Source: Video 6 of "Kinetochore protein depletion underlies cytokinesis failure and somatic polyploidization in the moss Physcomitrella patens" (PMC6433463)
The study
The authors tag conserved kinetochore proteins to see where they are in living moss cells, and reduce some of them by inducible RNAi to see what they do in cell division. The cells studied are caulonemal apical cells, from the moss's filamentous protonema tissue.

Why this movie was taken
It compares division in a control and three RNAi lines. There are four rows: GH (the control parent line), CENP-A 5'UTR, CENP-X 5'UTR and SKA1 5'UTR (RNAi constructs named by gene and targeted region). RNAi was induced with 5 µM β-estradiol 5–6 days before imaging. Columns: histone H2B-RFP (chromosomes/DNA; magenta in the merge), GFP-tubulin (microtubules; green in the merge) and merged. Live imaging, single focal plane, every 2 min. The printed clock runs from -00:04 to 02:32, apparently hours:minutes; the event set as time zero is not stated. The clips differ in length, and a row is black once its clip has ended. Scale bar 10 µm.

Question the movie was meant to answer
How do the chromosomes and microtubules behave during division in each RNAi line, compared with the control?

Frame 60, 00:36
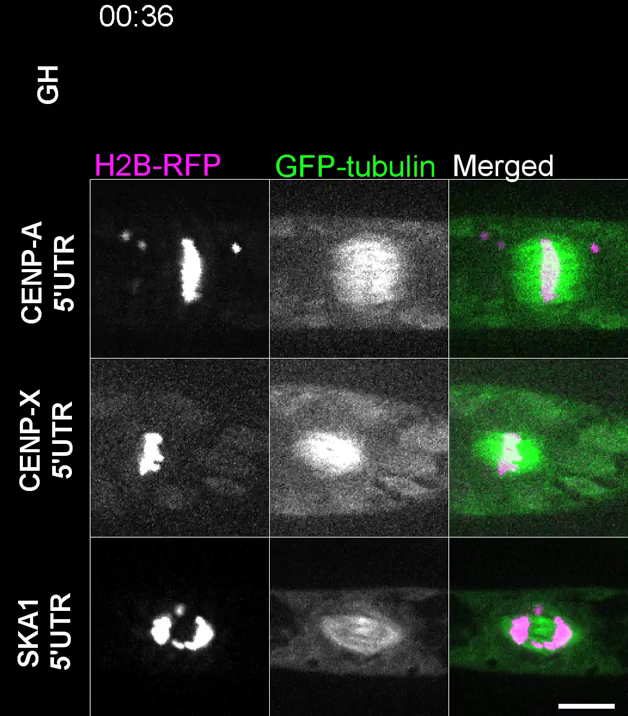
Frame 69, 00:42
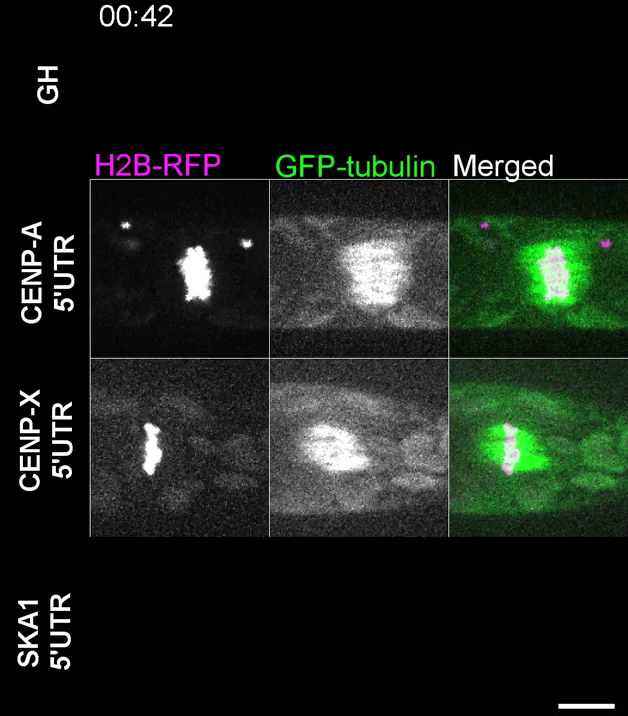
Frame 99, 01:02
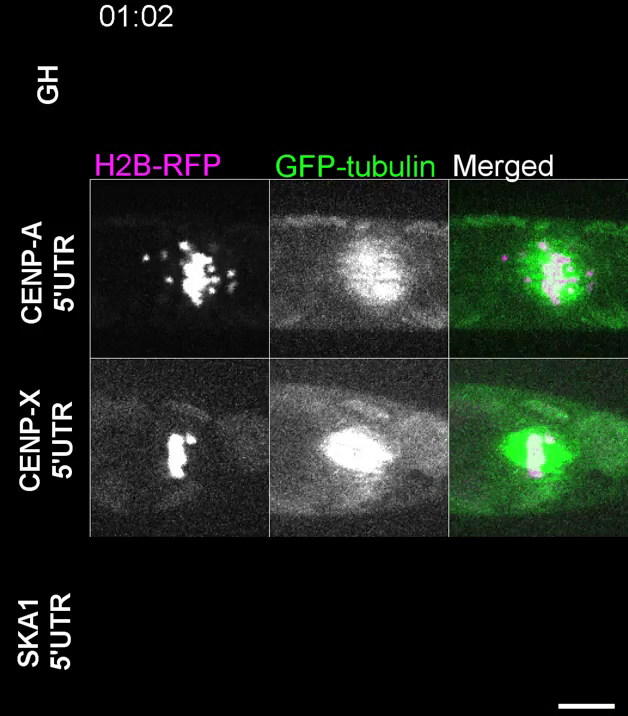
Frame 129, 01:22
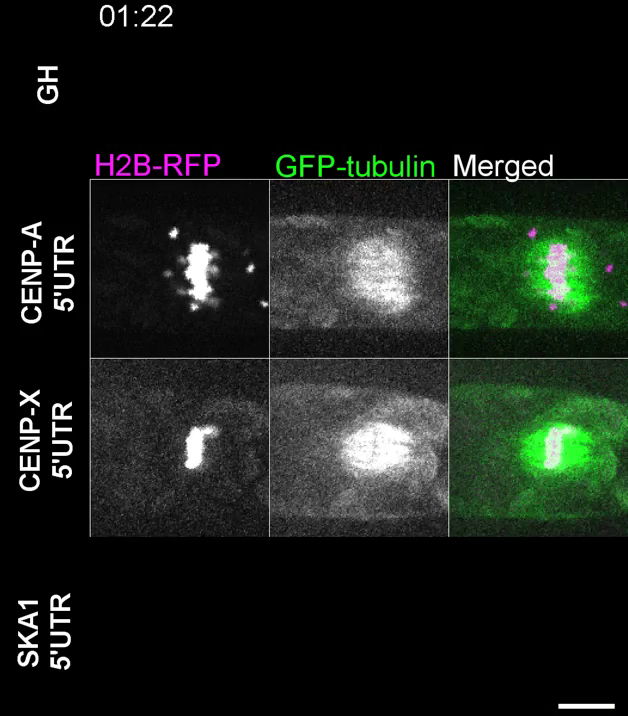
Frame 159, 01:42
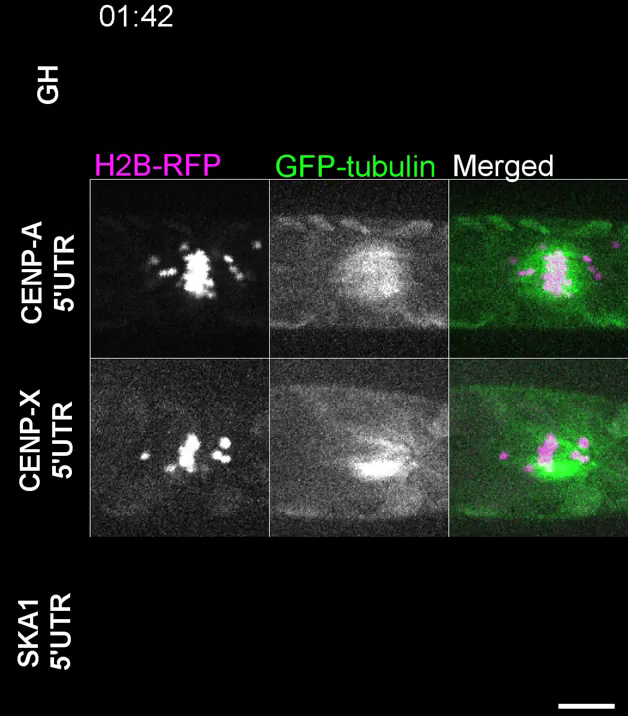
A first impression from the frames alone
Long arrest despite repeated, apparently complete alignment. Seen: the plate is narrow, with no obvious stray chromosome in view, around 00:40-00:48 and again around 01:18-01:28, inside a strong bipolar spindle, yet anaphase does not start. The control enters anaphase within a few minutes of forming a clean plate, and SKA1 within about 4-8 minutes of recapturing its last stray. Established: one unattached kinetochore can keep the spindle checkpoint active. Inference: CENP-X kinetochores may attach without a stable, satisfying attachment. Alternatively, strays may be out of plane, or the block may be something else, such as unresolved DNA linkage, which is worth considering because CENP-X also works in DNA repair in other organisms.

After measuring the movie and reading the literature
Moss chromosomes look aligned but stay stalled
In one filmed moss cell with reduced CENP-X, the chromosomes look as tightly lined up as in a normal cell for at least 16 minutes without separating, and later leave the line a few at a time, but the single-plane film cannot show whether all of them were really in line.

The test that matters most limits the claim. When I added artificial strays to the clean-looking images of the CENP-X cell, single-sized ones were found in 30 of 30 trials when sharp or slightly blurred, but in only 6 of 30 at 1.6 um blur and 2 of 30 at 2.9 um. A chromosome well above or below the imaged plane would therefore be missed. Complete alignment is not shown.

What is seen, in 1 of 1 CENP-X cell: chromosomes gather on a bipolar spindle and stay for about 90 min. The plate is 3.2-3.8 um wide at nine consecutive time points, 0:40-0:56, as tight as the control plate (3.6-3.9 um), which separates about 4-6 min after tightening, and the SKA1 plate, which separates about 10 min after its last visible stray. The plate then loosens, tightens, throws out a knob at 1:22 and tightens again, so the reader's second window is not uniformly clean. No stray is segmented in the plane before 1:34, and signal beside the plate is no higher than control in the windows, although it rises at 12 and 90 min.

From 1:34 bodies leave a still-standing plate one or a few at a time, 6-8 min before spindle tubulin falls; chromatin is strewn between the poles by 1:50-1:52. A faint chromatin arc then links the groups, which keeps a DNA-linkage explanation open. One SKA1 cell in Video 8 also loses chromosomes piecemeal, but its plate was not clean to begin with. No other movie I opened contains a CENP-X cell.

The source paper already plots the delay, with CENP-X 5'UTR cells reaching about 75-137 min against about 12 for controls, shows an aligned plate at 00:56, and rescues the delay. It does not, in the passages I read, discuss the stall despite apparent alignment. The nearest result I opened is chromosome scattering after extended metaphase in human cells. What is left as new is a time course in one cell.

Cause is untested. I commit to a kinetochore/checkpoint-type delay at 0.65, with hidden misaligned chromosomes (0.4) ahead of aligned but unsatisfied attachments (0.25). The break-up is more likely a slow, uncoordinated anaphase (0.65) than cohesion fatigue (0.35). Deciding needs 3D imaging with kinetochore and checkpoint markers, and CENP-X RNAi without Mad2, whose frameshift line the paper reports as obtained.

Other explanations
1) Misaligned chromosomes out of the imaged plane, about 0.4 (inside the class above). For: single plane, dim row, drifting cell, detection fails at 1.6 um blur, SKA1's stray is lost at 18 min. Against: one would have to stay hidden through the window; no in-plane stray until 94 min.
2) Aligned but checkpoint-unsatisfied attachments, about 0.25 (inside the class above). For: control-like plate for nine points. Against: repeated loosening; no marker; full alignment not shown.
3) DNA linkage or repair defect, about 0.15. For: faint arc of chromatin between the groups at 112-118 min, which goes against my earlier statement that no bridge was evident; Arabidopsis MHF2 acts with FANCM in meiosis (abstract). Against: the arc could be lagging or decondensing chromosomes; linkage does not readily explain piecemeal escape.
4) Failure to trigger APC/C or separase independently of kinetochores, about 0.1. For: plate without anaphase. Against: delay also in CENP-A and SKA1 RNAi.
5) Photodamage or sick cell, about 0.1. For: dim, long imaging; the control clip is only about 22 min and gives no dose control. Against: spindle stays bright; population rescue.
Separate question, how the plate breaks up: slow, uncoordinated anaphase about 0.65; cohesion fatigue about 0.35. Single chromatids are not resolved, and strewn chromatin with falling spindle tubulin follows within 10-18 min, which favours exit; the bodies leave 6-8 min before tubulin falls, which favours fatigue.

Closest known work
Nearest opened: PMC3149067 (passages). In human cells, extended metaphase leads to piecemeal chromosome scattering through uncoordinated cohesion loss, 78+/-25 min from NEBD in one condition; it says Ska3 inhibition and a Spindly mutant keep the checkpoint active with aligned chromosomes. Same: plate, no anaphase, then escape one by one. Differs: many human cells, cohesion tested; here 1 moss cell, alignment and cohesion untested.
PMC3492190 (opened, passages): cohesion fatigue after proTAME; a few chromosomes detach first, many later. Same order; differs in cause, organism and in the long arrest afterwards.
PMC1762334 (abstract only): PIASgamma loss gives normal plates, active checkpoint, metaphase block. Differs in gene, organism and persisting cohesion.
PMC4132730 (abstract only): Arabidopsis MHF2 with FANCM in meiosis; relevant to the linkage rival only.
PMC6433463 (source): already plots the CENP-X delay.
Left as new: only the time course in one cell, a plate of control tightness held at least 16 min, then piecemeal break-up. My searches of open titles and abstracts found no plant report of that sequence.

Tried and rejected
Using absence of flank haze as proof of full alignment: rejected by injected strays. Saying no bridge is evident: withdrawn, a faint arc is present at 112-118 min. Second window fully clean: rejected, protrusion at 1:22. Video 8 SKA1 as a repeat of the clean-plate stall: rejected, plate not clean at its start. First segmentation of the control row caught printed letters and was discarded (replaced by). Otsu spindle extent before 24 min in the dim row: unstable, not used. Stray size to separate chromatids from chromosomes: impossible with saturated, clustered H2B. Frozen frames: rejected. Video 5 as a test: plates not resolved.

